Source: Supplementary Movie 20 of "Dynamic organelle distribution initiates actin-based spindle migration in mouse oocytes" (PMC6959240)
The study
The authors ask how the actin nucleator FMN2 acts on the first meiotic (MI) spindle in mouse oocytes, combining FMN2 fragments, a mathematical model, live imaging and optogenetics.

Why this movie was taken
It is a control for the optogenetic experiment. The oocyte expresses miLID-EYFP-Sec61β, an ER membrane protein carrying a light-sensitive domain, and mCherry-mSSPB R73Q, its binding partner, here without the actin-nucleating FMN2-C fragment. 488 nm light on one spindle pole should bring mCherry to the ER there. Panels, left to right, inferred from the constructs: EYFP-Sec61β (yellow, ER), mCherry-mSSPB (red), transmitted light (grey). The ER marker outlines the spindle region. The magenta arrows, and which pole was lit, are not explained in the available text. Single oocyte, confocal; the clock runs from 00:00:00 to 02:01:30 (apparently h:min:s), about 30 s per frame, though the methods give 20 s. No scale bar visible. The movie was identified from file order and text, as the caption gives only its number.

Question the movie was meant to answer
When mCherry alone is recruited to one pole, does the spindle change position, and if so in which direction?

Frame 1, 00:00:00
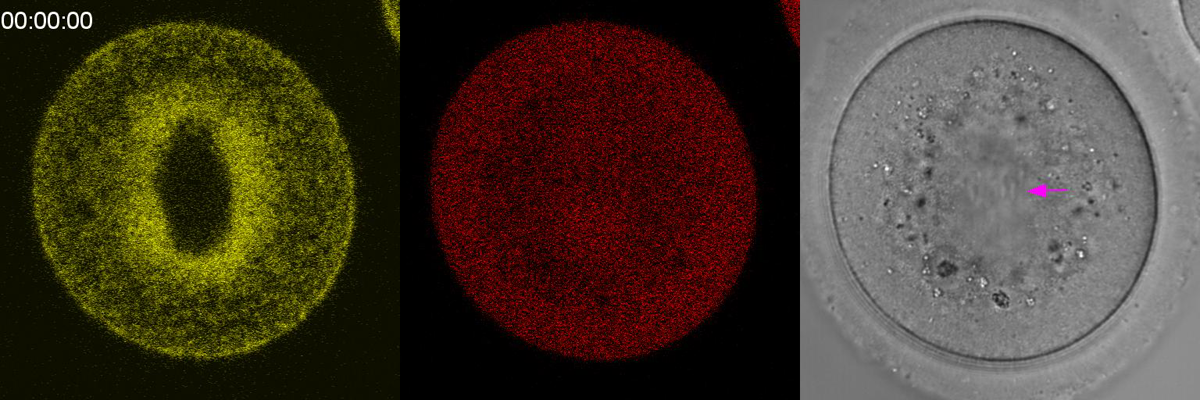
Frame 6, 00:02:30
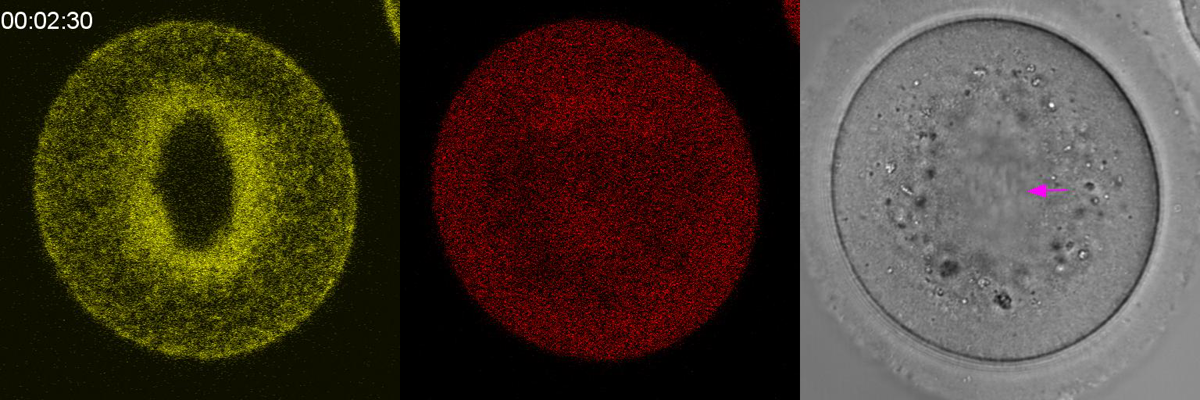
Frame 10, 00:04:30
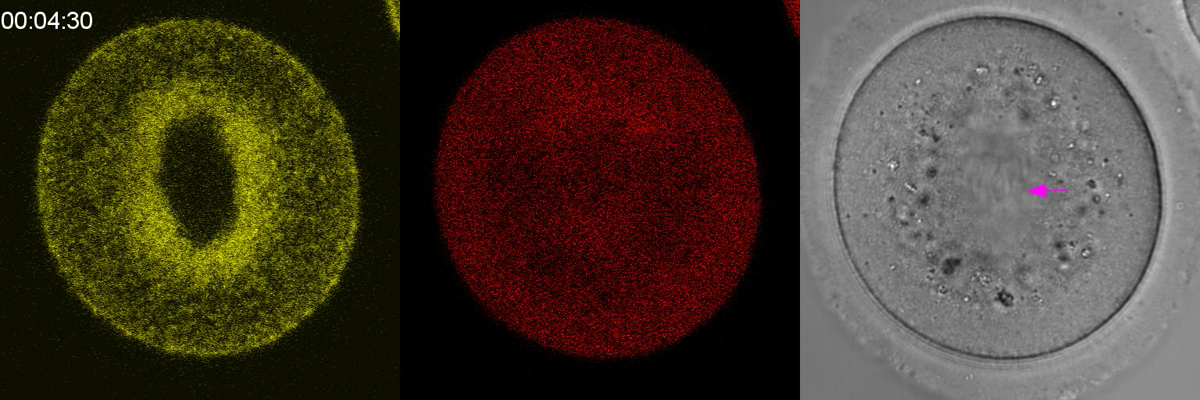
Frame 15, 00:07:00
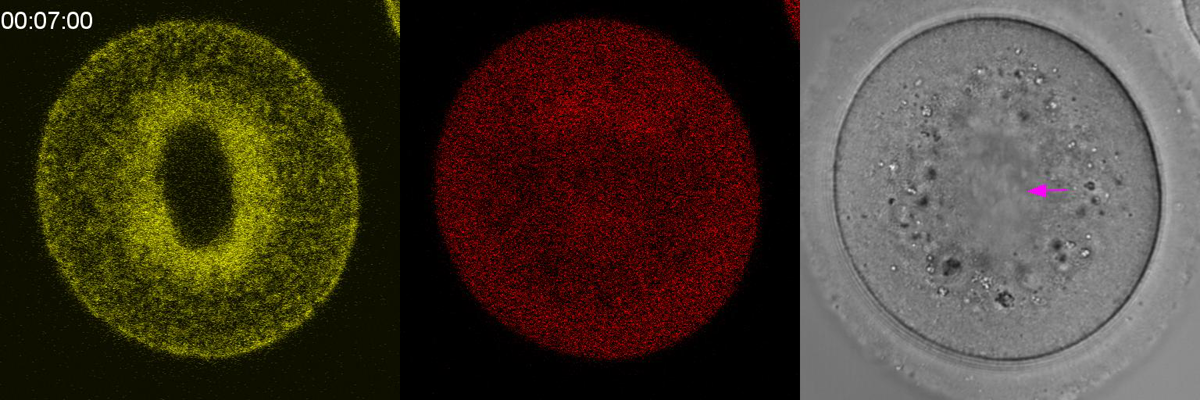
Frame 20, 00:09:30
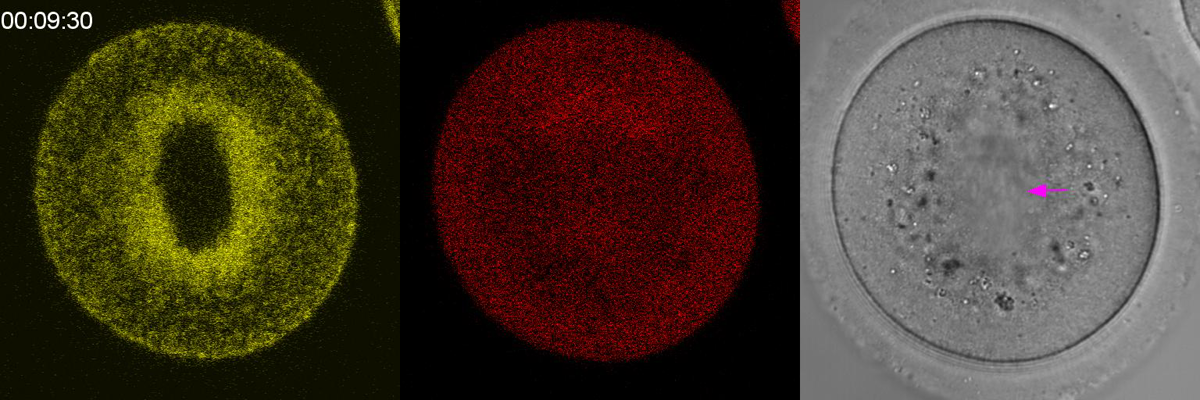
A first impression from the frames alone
ER thins ahead of the spindle and thickens behind it. Frames: the sheath is nearly even at the start, but later forms a broad bright crescent behind the unlit pole and a thin arch ahead. The notes measured about 11 to 8% of the diameter ahead and 14 to 20% behind. Bleaching could exaggerate the thin side but cannot thicken the trailing side. Established, per the notes: a slight ER increase at the back edge of migrating spindles is reported. Inference: if FMN2 rides on this ER, the trailing crescent could concentrate pushing actin, so that movement and ER asymmetry reinforce each other; passive wake filling would look similar.

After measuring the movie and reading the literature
Membrane builds up behind a moving egg spindle
As the chromosome-dividing spindle moves off-centre in a mouse egg, the internal membrane around it thickens behind and weakens in front; the source paper already plots this in other eggs, and its cause and effect were not tested here.

In a mouse oocyte the first meiotic spindle sits in a sheath of ER. In this control only mCherry is recruited at the upper pole, and the spindle moves towards that pole. The first reader saw ER thin ahead and thicken behind.

The causal part is untested: no FMN2, actin, ER volume or stationary oocyte is shown. What is seen is a change in one plane. Behind, the sheath widens from about 10 to 16% of the cell diameter and its signal rises about 40%. Ahead, signal falls about 28%, but narrowing depends on the edge rule. The sheath was uneven from the start.

Both changes occur in 4 of 5 oocytes with ER movies during the first outward movement; in Movie 19 the front also gains by the sector measure. Light does not explain it: in Movie 21 the lit pole trails, and still gains. Movie 9, with another fluorophore, agrees in direction.

The best explanation is that ER fills the space the spindle leaves. In 5 of 5 oocytes the vacated area brightened to near the level of its neighbouring sheath. In Movie 20 the sheath's outer rear edge stayed put, and front loss matched a frozen ER cloud. But this is not the whole story. In the other 4 of 5 oocytes the front lost more ER than displacement predicts. In Movie 21 the back/front ratio rose from 1.35 to 1.80 before any clear net movement, and by a threshold measure ER rose earlier than motion in 3 of 4 optogenetic oocytes. Focus change, active transport or a driving role for ER could each contribute.

The feedback idea therefore stays open but weak. Besides that timing, Movie 22 speaks against it: the spindle was driven back although ER remained greater at the newly leading pole, and no ER build-up formed behind the reversed spindle. There the trailing pole was lit and carried added FMN2-C, which complicates both points.

The asymmetry itself is already in the source paper. The text calls ER distribution slightly asymmetric. Fig. 3m and Supplementary Figs 3e and 4a-f plot the ER back/front ratio over two hours, with squared displacement in Fig. 3m and Supplementary Fig. 4. The supplement reports the trend as not significant (n=5, p=0.5385). A reviewer had raised both ER-driven nucleation and earlier back-edge ER observations. The authors propose feedback through mitochondria, and their model keeps ER attached to the spindle throughout. What is left here is modest: where the ER changes, and a hint, clear in one oocyte, that it can change before motion.

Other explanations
(1) ER asymmetry precedes and helps drive motion through FMN2 (about 15%). For: Movie 21 above; ER reached 25% and 50% of its rise before motion in 3 of 4 optogenetic oocytes (Movie 20 26/52 v 38/60 min; 21 59/74 v 82/90; 19 13/18 v 15/27), and later in Movie 22 (41/57 v 19/39). A saturating ratio would also cross early, as seems so in Movie 20. Rate-of-change lags were inconsistent (-8, -22, +27, 0 min). Against: in Movie 22 the spindle moved back while more ER remained at the newly leading pole; new FMN2-C at the other pole could override this. Neither FMN2 nor actin is seen. (2) Active recruitment behind or removal ahead, without feedback (about 15%). For: excess front loss in 4 of 5, and Movie 21's early rise. (3) Tilt, focus or changing optical section (about 10% as main cause). For: void area shrank about 14% in Movie 20 and 25% in Movie 21; the authors say tilt altered apparent ER in an earlier version. Against: same sign in the paper's other oocytes. (4) 488 nm bleaching (about 5% as main cause). Against: in Movie 21 the lit pole trails yet gains (1286 to 1959); Movie 9 uses mKate2 with no local activation described. It may add to front loss in Movie 20, and may hide a rear gain after reversal in Movie 22, where the trailing pole is lit.

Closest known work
Nearest, opened: PMC6959240, the source. Same: Sec61β ER back/front ratio rising with displacement during MI migration. Different: other oocytes, intensity ratio only. Left as new: only single-plane measurements of where the change occurs (vacated space versus front) and its timing; no new phenomenon. PMC3637269 (opened, passages): live ER ring surrounds the migrating spindle; no front/back measure in passages read. PMC11095938 (opened, passages): FMNL2 needed for normal ER distribution; no trailing asymmetry in passages read. The FitzHarris DiI work was not found in the searchable set and was not read; known here only through the reviewer's words. PMC5640700 not opened, ascidian cortical ER.

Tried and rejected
Bleaching as main cause. Pure passive wake as the whole cause: rejected, by excess front loss in 4 of 5 and by Movie 21 timing. Rate-of-change lag: inconsistent. Reversal: after it in Movie 22 the new front gained slightly (36.1 to 38.0) and the new rear fell (12.1 to 9.4), although the vacated area filled to its neighbour's level (31 v 30-34). Movie 14 as a stationary control: a simulation without ER. Side note, not scored: the void in Movie 20 oscillates at 9.5 min (autocorrelation 0.80), weaker at 7-9 min in Movies 19 and 22 and unclear in Movie 21; it correlates with total YFP (-0.59), cell area (0.50) and DIC sharpness (-0.30), so an instrument or focus cycle is not excluded.

